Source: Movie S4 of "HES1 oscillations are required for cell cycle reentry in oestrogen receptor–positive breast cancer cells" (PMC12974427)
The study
The authors arrest oestrogen receptor-positive MCF-7 breast cancer cells in G0/G1 with the CDK4/6 inhibitor palbociclib, wash the drug out, and follow single cells live to ask how levels of the transcription factor HES1 relate to arrest and release.

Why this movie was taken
It is the HES1 misexpression test. The cells carry endogenous mVenus-HES1 (not shown) plus a doxycycline-inducible mScarlet-HES1 (Tet-mS-HES1), meant to sustain HES1 around release. They had 3 days of palbociclib, with doxycycline added after 24 h, then were released into growth medium with doxycycline. Red is Tet-mS-HES1; not every cell induces it. Pale spots are tracking marks on cells positive at release, not a stain. The faint grey background looks like transmitted light, but this is not stated. One field; printed clock 0 to 25 h (caption says 24 h); 76 frames, so about 20 min apart. Scale bar 70 µm.

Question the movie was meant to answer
What do cells expressing induced HES1 at release do over the next day, and do they divide or not?

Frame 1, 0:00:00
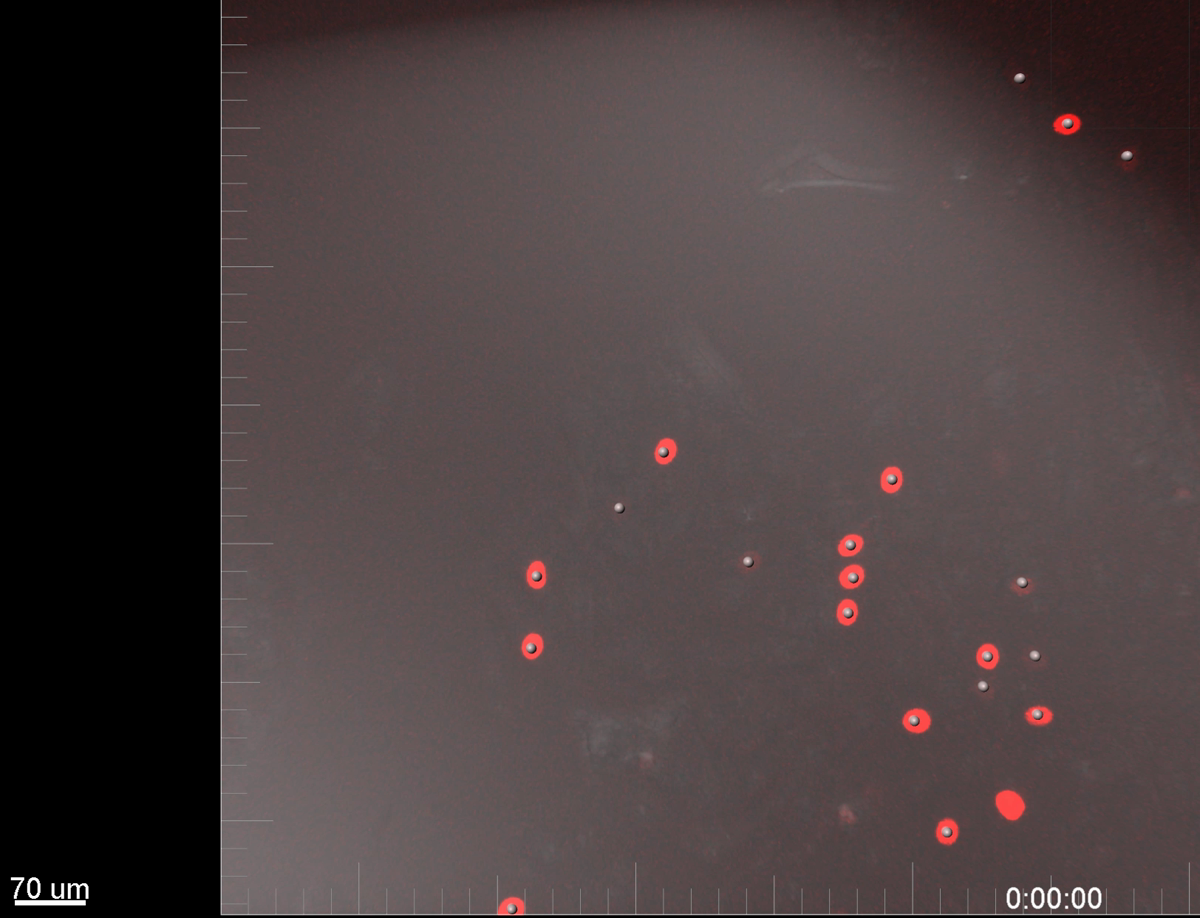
These MCF-7 cells have just lost the drug that held them in G0/G1. Normally, oestrogen and growth-factor signalling raises cyclin D, and CDK4/6 begins to phosphorylate RB, freeing E2F to switch on S-phase genes. Palbociclib blocks that step, and washout should let it resume. HES1 is a short-lived repressor that shuts off its own gene, so its level can fluctuate. In earlier MCF-7 work it dipped ahead of division, while in neural stem cells sustained high HES1 favours quiescence. The doxycycline-driven copy escapes that self-repression, so the experiment asks whether cells denied a fall in HES1 can still re-enter the cycle and divide.

At release, about 13 tracked cells already hold abundant mScarlet-HES1, and about seven more show little or none above background, so induction is very uneven. The protein fills compact, smooth-edged ovals, as expected of a transcription factor confined to intact interphase nuclei. No cell shows a mitotic figure, which fits G0/G1 arrest, although the marker does not distinguish G1 from S or G2. One bright, larger nucleus is untracked, for reasons not given. The strong signals look saturated, so their levels cannot be ranked, and non-inducing neighbours are too faint to serve as controls.

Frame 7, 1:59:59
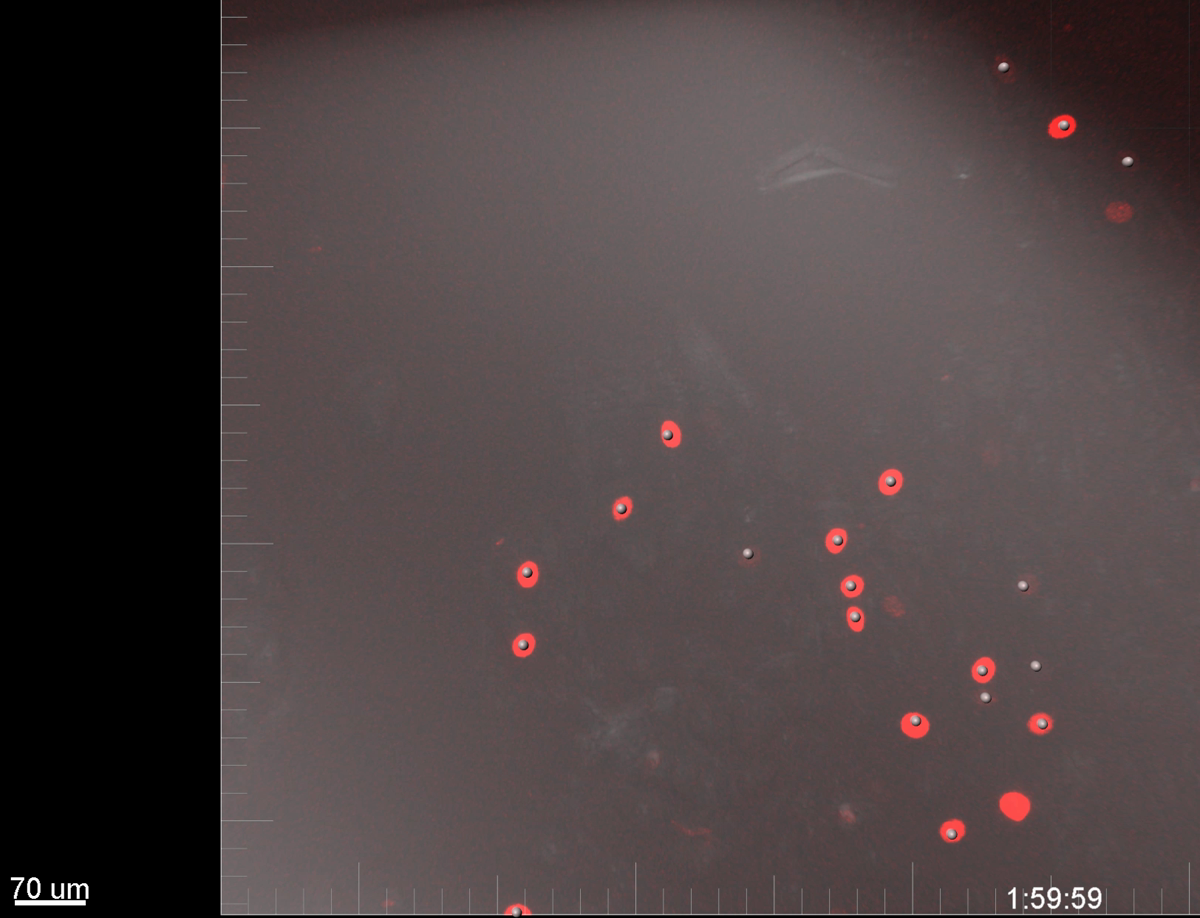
The inducible promoter is still switching on cell by cell, long after doxycycline was added. One tracked cell left of centre goes from almost no mScarlet-HES1 to a strongly filled nucleus, first clearly rising at about 40 min and bright by 1:40. Its neighbours stay steady, so induction fits better than a focus change. Two untracked nuclei also become faintly visible late in the interval, one near the upper-right group and one beside the central column of three. Tet promoters often fire in random bursts, and the fluorophore must mature before it shows, so transcription probably began earlier than the glow. A short-lived protein accumulating this far implies strong synthesis.

The other bright cells hold their signal in oval nuclei that only shift and turn slightly, and none divides. That says little yet about HES1: cells released from G1 must still copy their DNA, which normally takes many hours, before mitosis.

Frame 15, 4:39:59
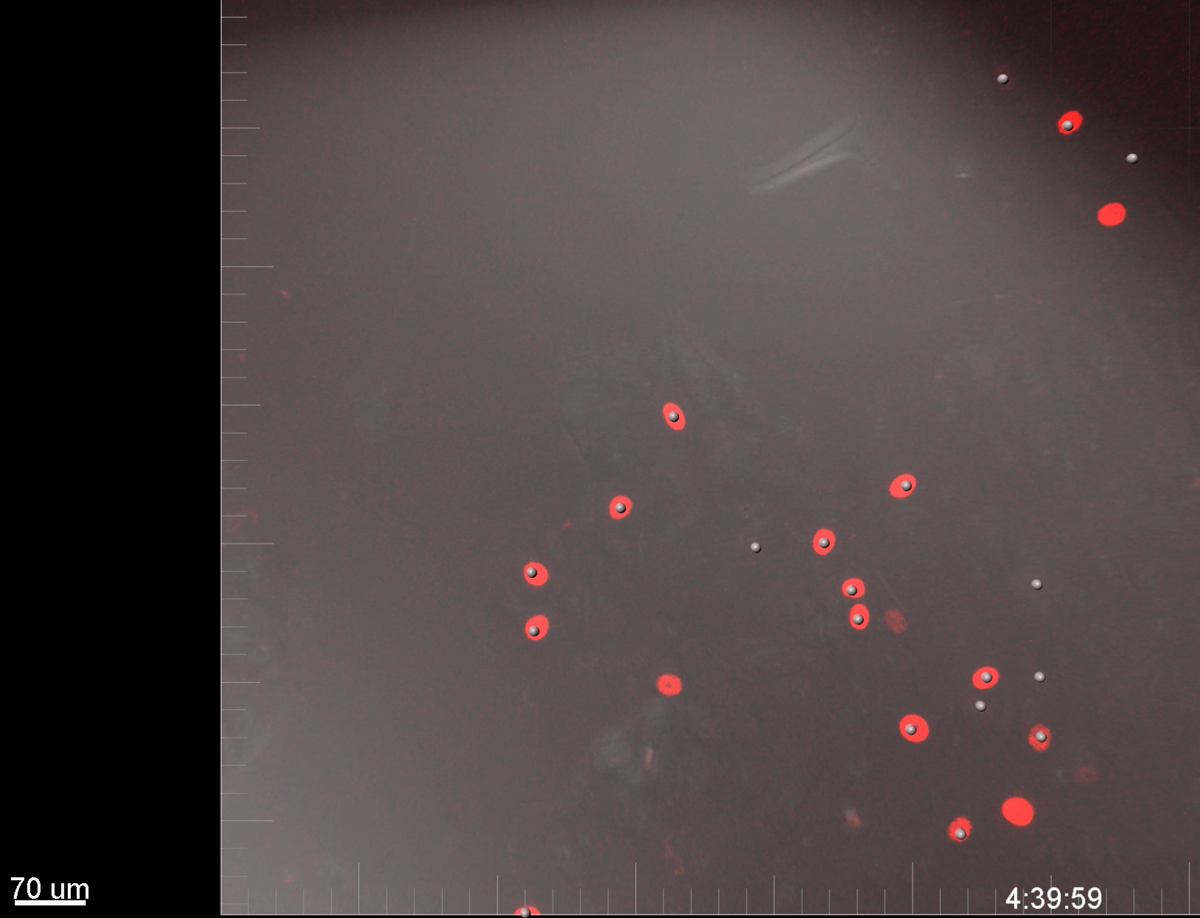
Induced HES1 is now moving in both directions, as expected when a bursty promoter drives a protein that cells keep degrading. The untracked upper-right nucleus climbs from faint to near-saturated mScarlet-HES1. Another untracked cell, below and left of centre, is barely visible at about 2:20, clear by 3:00 and bright by 4:20. The cell beside the central column stays dim, and a new faint nucleus appears late at lower right.

Meanwhile two tracked cells at lower right lose signal and turn patchy, and the weak glow around several low-expressing tracked cells disappears. Loss of HES1 probably outpaces synthesis there, although focus drift could contribute. The dark spots in the dimmer nuclei are probably nucleoli, from which the protein is largely excluded; saturation would hide them elsewhere. Doxycycline therefore does not guarantee constant HES1 in every cell.

No tracked cell divides and nuclei remain oval, which is still uninformative less than five hours after release.

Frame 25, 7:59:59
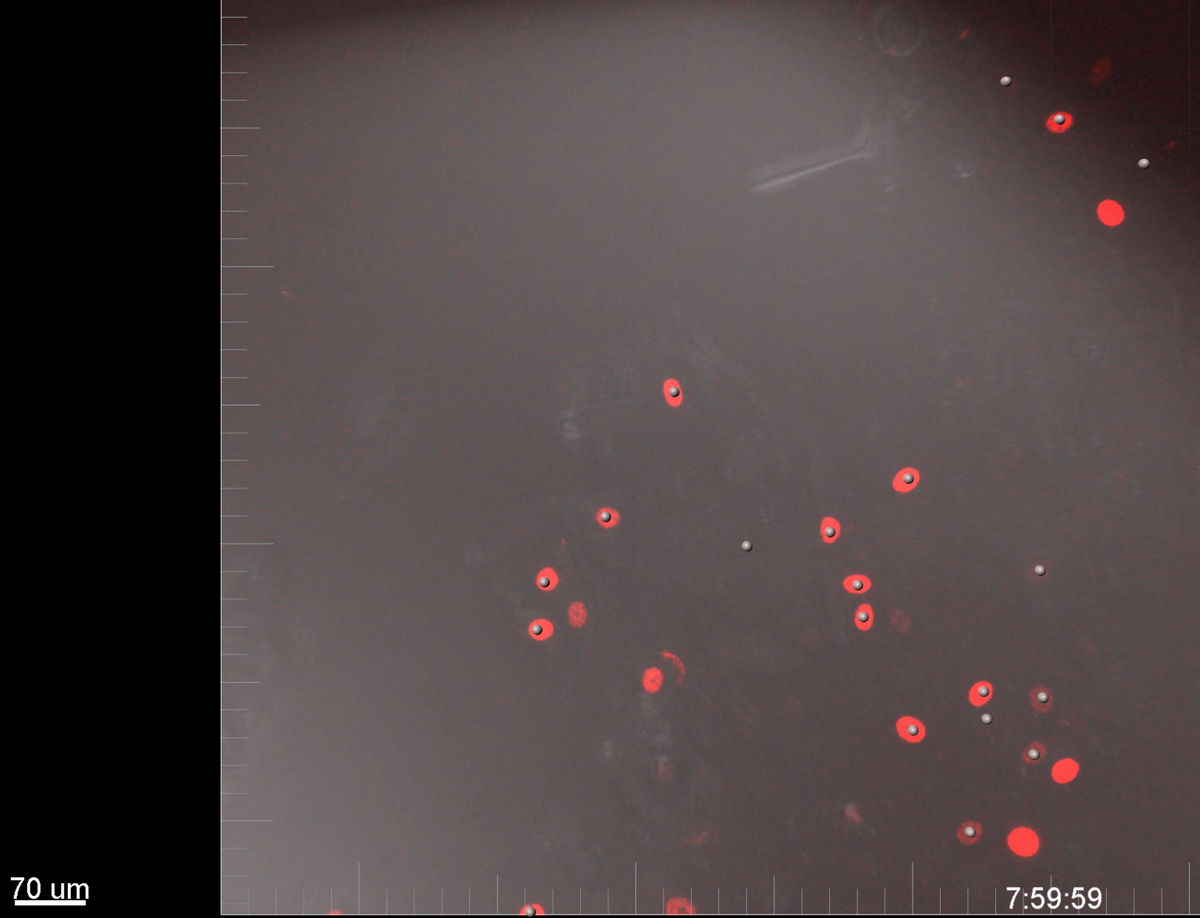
Individual cells keep setting their own HES1 level, so the group marked positive at release is no longer uniformly high. The untracked lower-right cell fills its faint nucleus with mScarlet-HES1, bright by about 6:20 and near-saturated at 8:00. Beside it, the two tracked cells that had turned patchy dim further, though another tracked cell just above gains weak signal from about 5:20. Opposite changes among neighbours make focus drift a poorer explanation than I allowed earlier. The decline takes hours, whereas HES1 half-life in mouse fibroblasts is about 20 min, so the fading cells probably still synthesise some, or the fusion is more stable.

Another cell switches on beside the left-hand pair from about 5:40, while the one beside the central column fades.

All twenty or so tracked cells persist undivided; the crescent now beside an untracked nucleus drifted in from far away and is not a mitotic figure. Some cells may have entered S phase, but this marker cannot show it.

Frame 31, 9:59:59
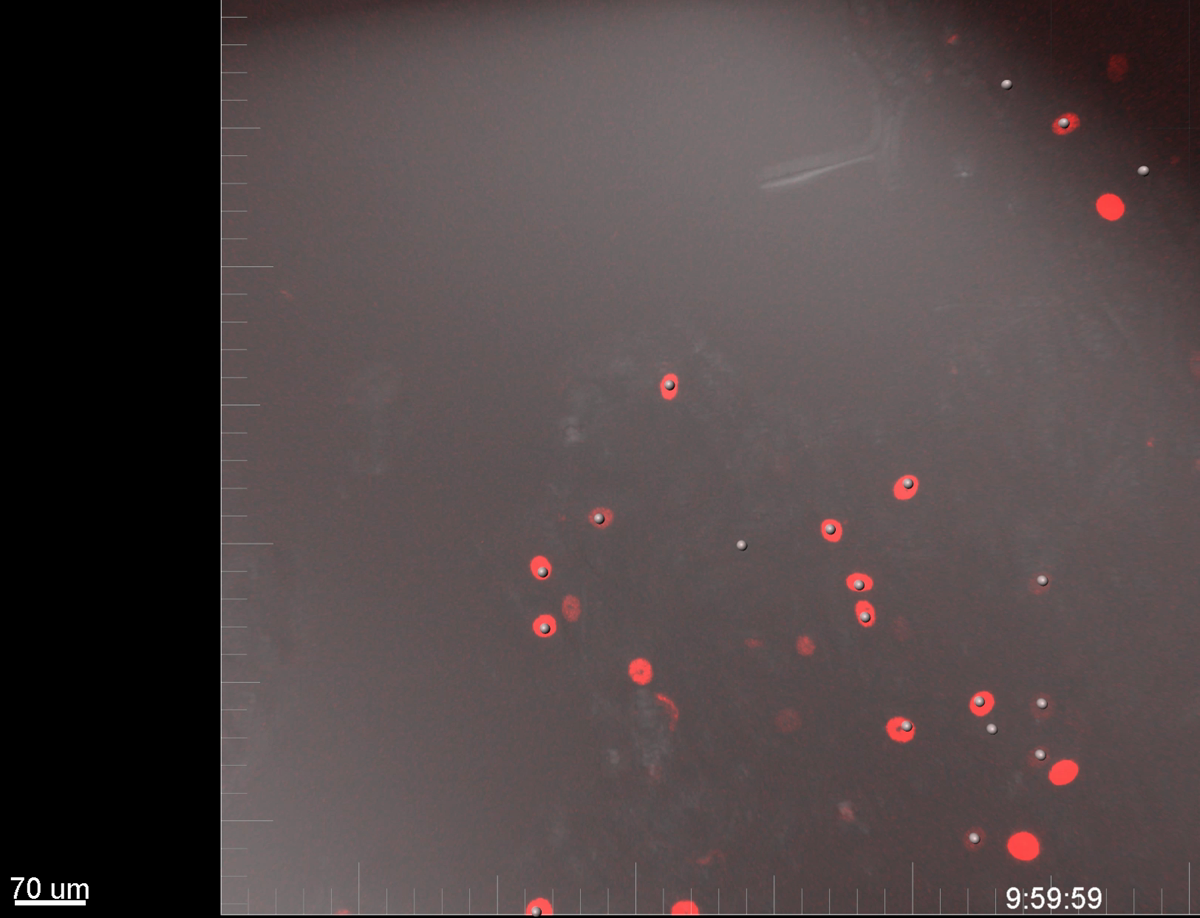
The cells are still gaining and losing induced HES1 independently. The cell above the left-hand pair, the same one that switched on between 0:40 and 1:40, now declines from bright to patchy mScarlet-HES1 while the pair stays bright, so degradation has probably outrun a slowed or paused promoter in that cell alone. Its plateau lasted roughly six hours, which makes it a long pulse of induction rather than sustained expression. The weak tracked cells at lower right sink further toward background, including the one that began gaining signal at about 5:20. Its rise and fall within a few hours is what a short promoter burst followed by protein turnover would produce.

Elsewhere synthesis is starting: an untracked cell below the central column emerges from about 8:40 and a fainter one near it by 10:00, and the untracked nucleus at the bottom edge fills in. The untracked nucleus left of centre, bright since about 4:00, holds its level.

Most bright tracked cells hold their signal in oval nuclei, and none divides. At ten hours that still cannot separate sustained arrest from normal progress through G1 or S.

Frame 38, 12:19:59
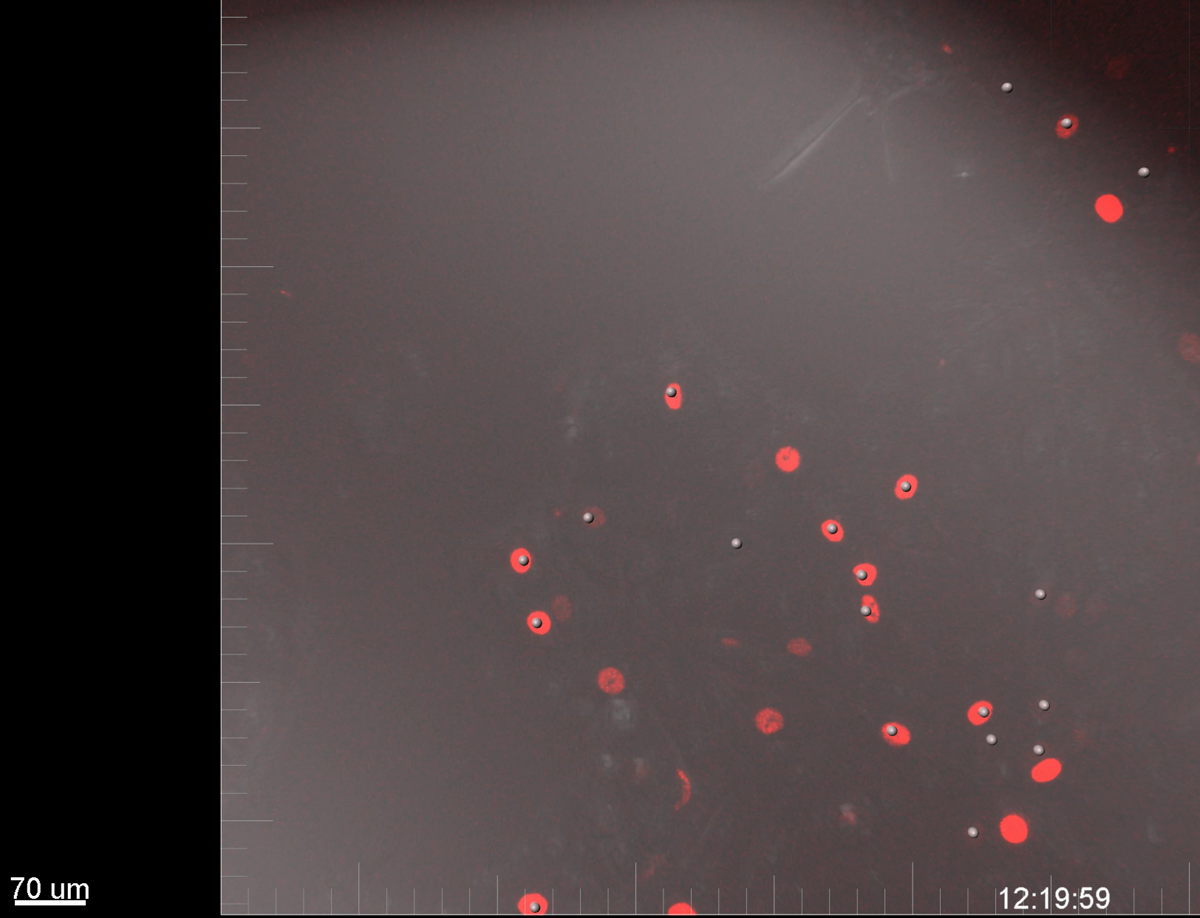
Another cell has fired its inducible promoter, more than ten hours after release. Above the central column, an untracked nucleus is faint at 10:20, clear by 10:40 and nearly as bright as its tracked neighbours by 12:00, so synthesis there far exceeds HES1 degradation. The late starter below the column also fills in, overtaking the dim nucleus that appeared before it. Both are fairly round, but the dark spots inside are probably intact nucleoli, which would place them in interphase rather than early mitosis.

Other cells are losing the protein over the same hours. The untracked nucleus left of centre turns patchy from about 11:20, after some seven hours of strong HES1. The tracked cell above the left-hand pair nears background, and the weak tracked cells at lower right, two of them strongly positive at release, become almost undetectable. Any fall in HES1 that might permit cycling is therefore already available to some cells that were positive at release.

The central-column nuclei change outline slightly but stay single, and no tracked cell divides. Halfway through, continued arrest and slow passage toward mitosis both remain possible.

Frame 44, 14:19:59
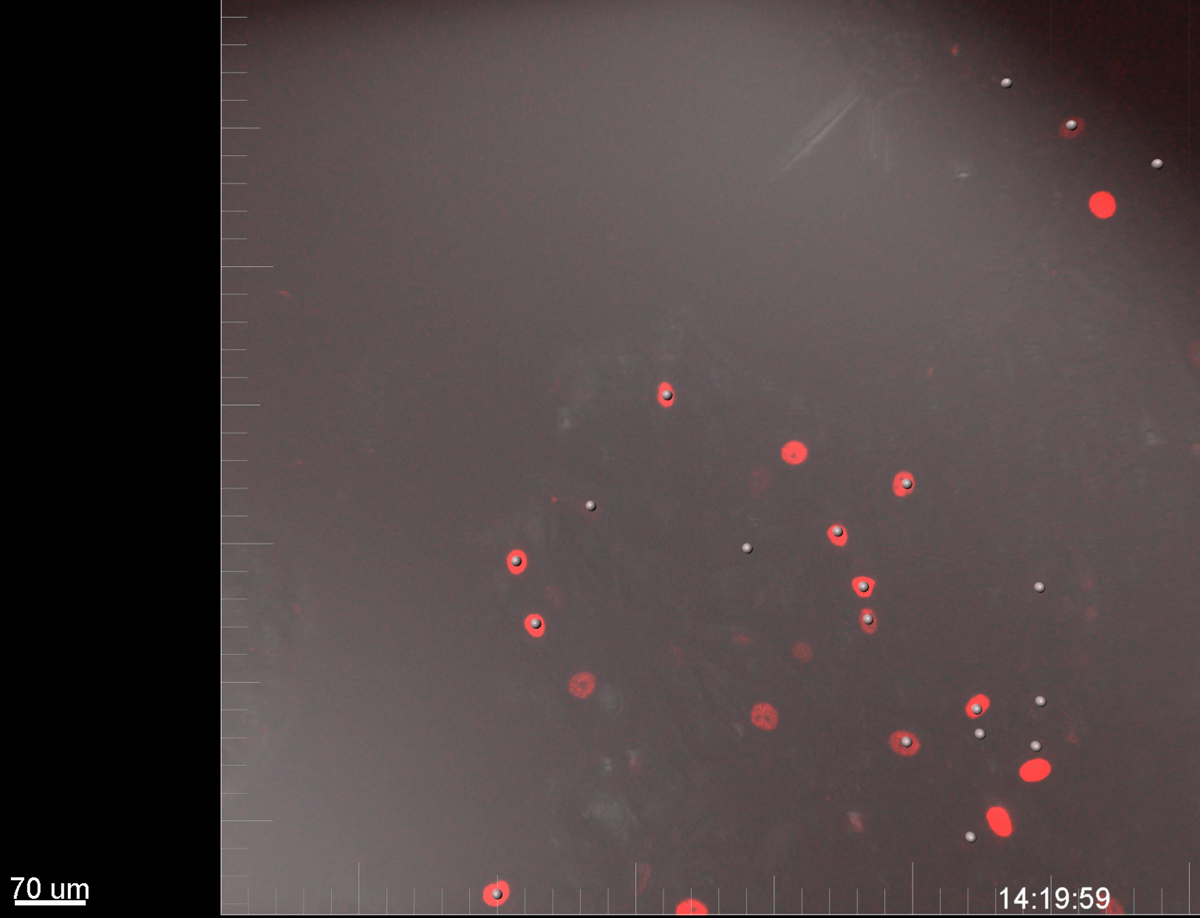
A first released cell has probably divided. At the right, above the lower-right group, an untracked cell with barely detectable mScarlet-HES1 shows a broad dim patch at 14:00 and two compact nuclei in its place at 14:20, as expected if the nuclear envelope broke down and the daughters then reimported the protein. The signal is very weak, so this reading is only moderately secure.

Meanwhile loss of induced HES1 outpaces synthesis in more of the strongly positive tracked cells, without any of them dividing. The cell between the central column and the lower-right group dims steadily from about 13:00, its nucleus turning patchy. The lowest column cell fades mainly after 13:40, the tracked upper-right cell becomes weak, and the one above the left-hand pair reaches background. No sister nucleus appears beside any of them, so degradation under a slowed promoter is likelier than halving by division. Bleaching fits less well, because the late-firing cell above the column stays bright under the same illumination, and a faint nucleus emerges beside it from about 12:40.

About eight tracked cells still hold strong mScarlet-HES1, in single nuclei. One early division elsewhere does not yet show that they are late.

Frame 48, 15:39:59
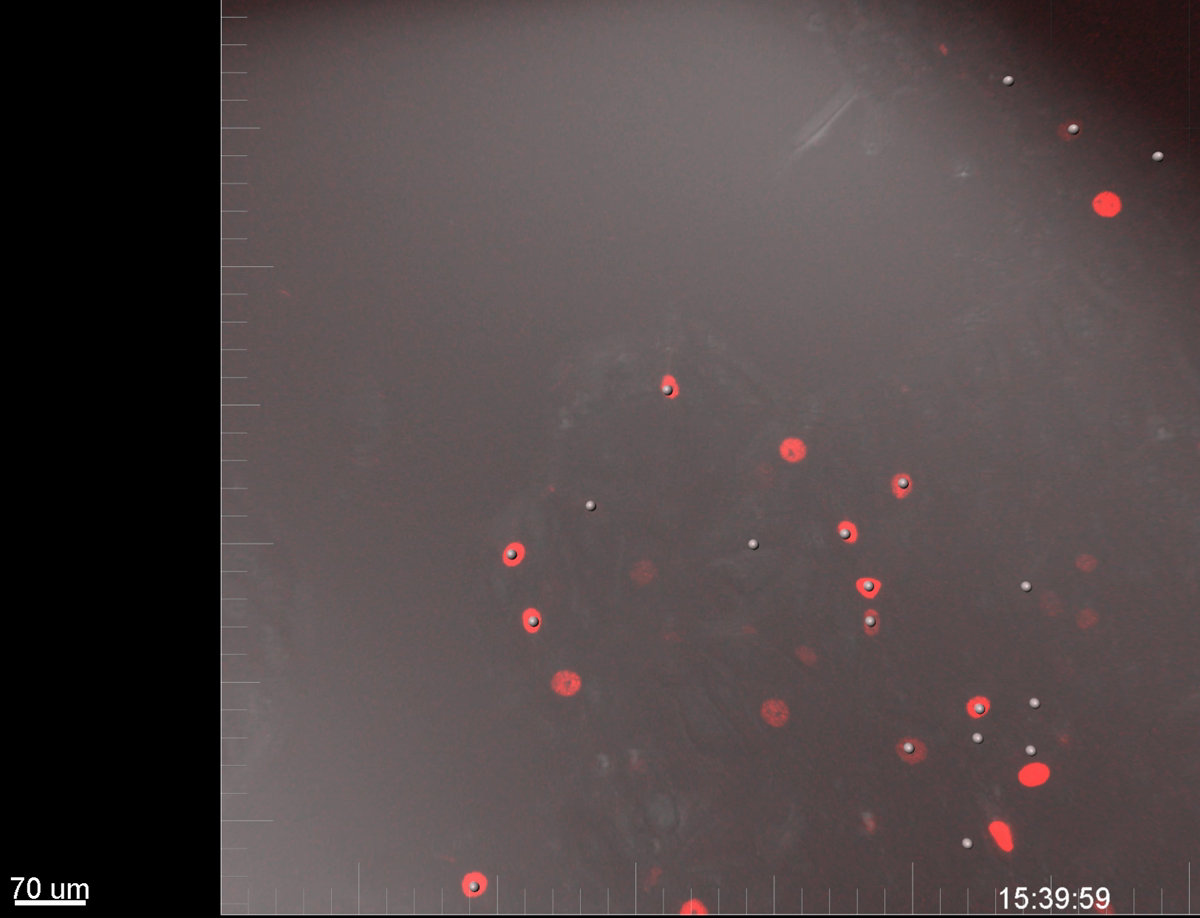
The pair of nuclei that appeared at the right at 14:20 brighten together, as sisters would if both reimport inherited mScarlet-HES1 and resume synthesis, and by 15:40 a third, unrelated nucleus begins to show between them and the nearby mark. Left of centre, the untracked nucleus that turned patchy around 12:00 regains mScarlet-HES1 from about 14:40, which suggests a second burst rather than permanent shut-off. Toward the centre from it a new faint nucleus emerges at about 15:00 and strengthens. The promoter is thus still restarting in some cells as it quietens in others.

Loss continues in the untracked late starter below the column and in three tracked cells: the lowest column cell, the upper-right cell and the one between the column and the lower-right group. Seven or eight tracked cells stay strongly positive.

The bright untracked nucleus at lower right narrows to a wedge by 15:40. Its sharp edge and the absence of rounding suggest deformation, perhaps during migration, rather than mitosis. No tracked cell divides, so more than fifteen hours of labelled HES1 has passed without division in the persistently bright cells, though slow cycling remains possible.

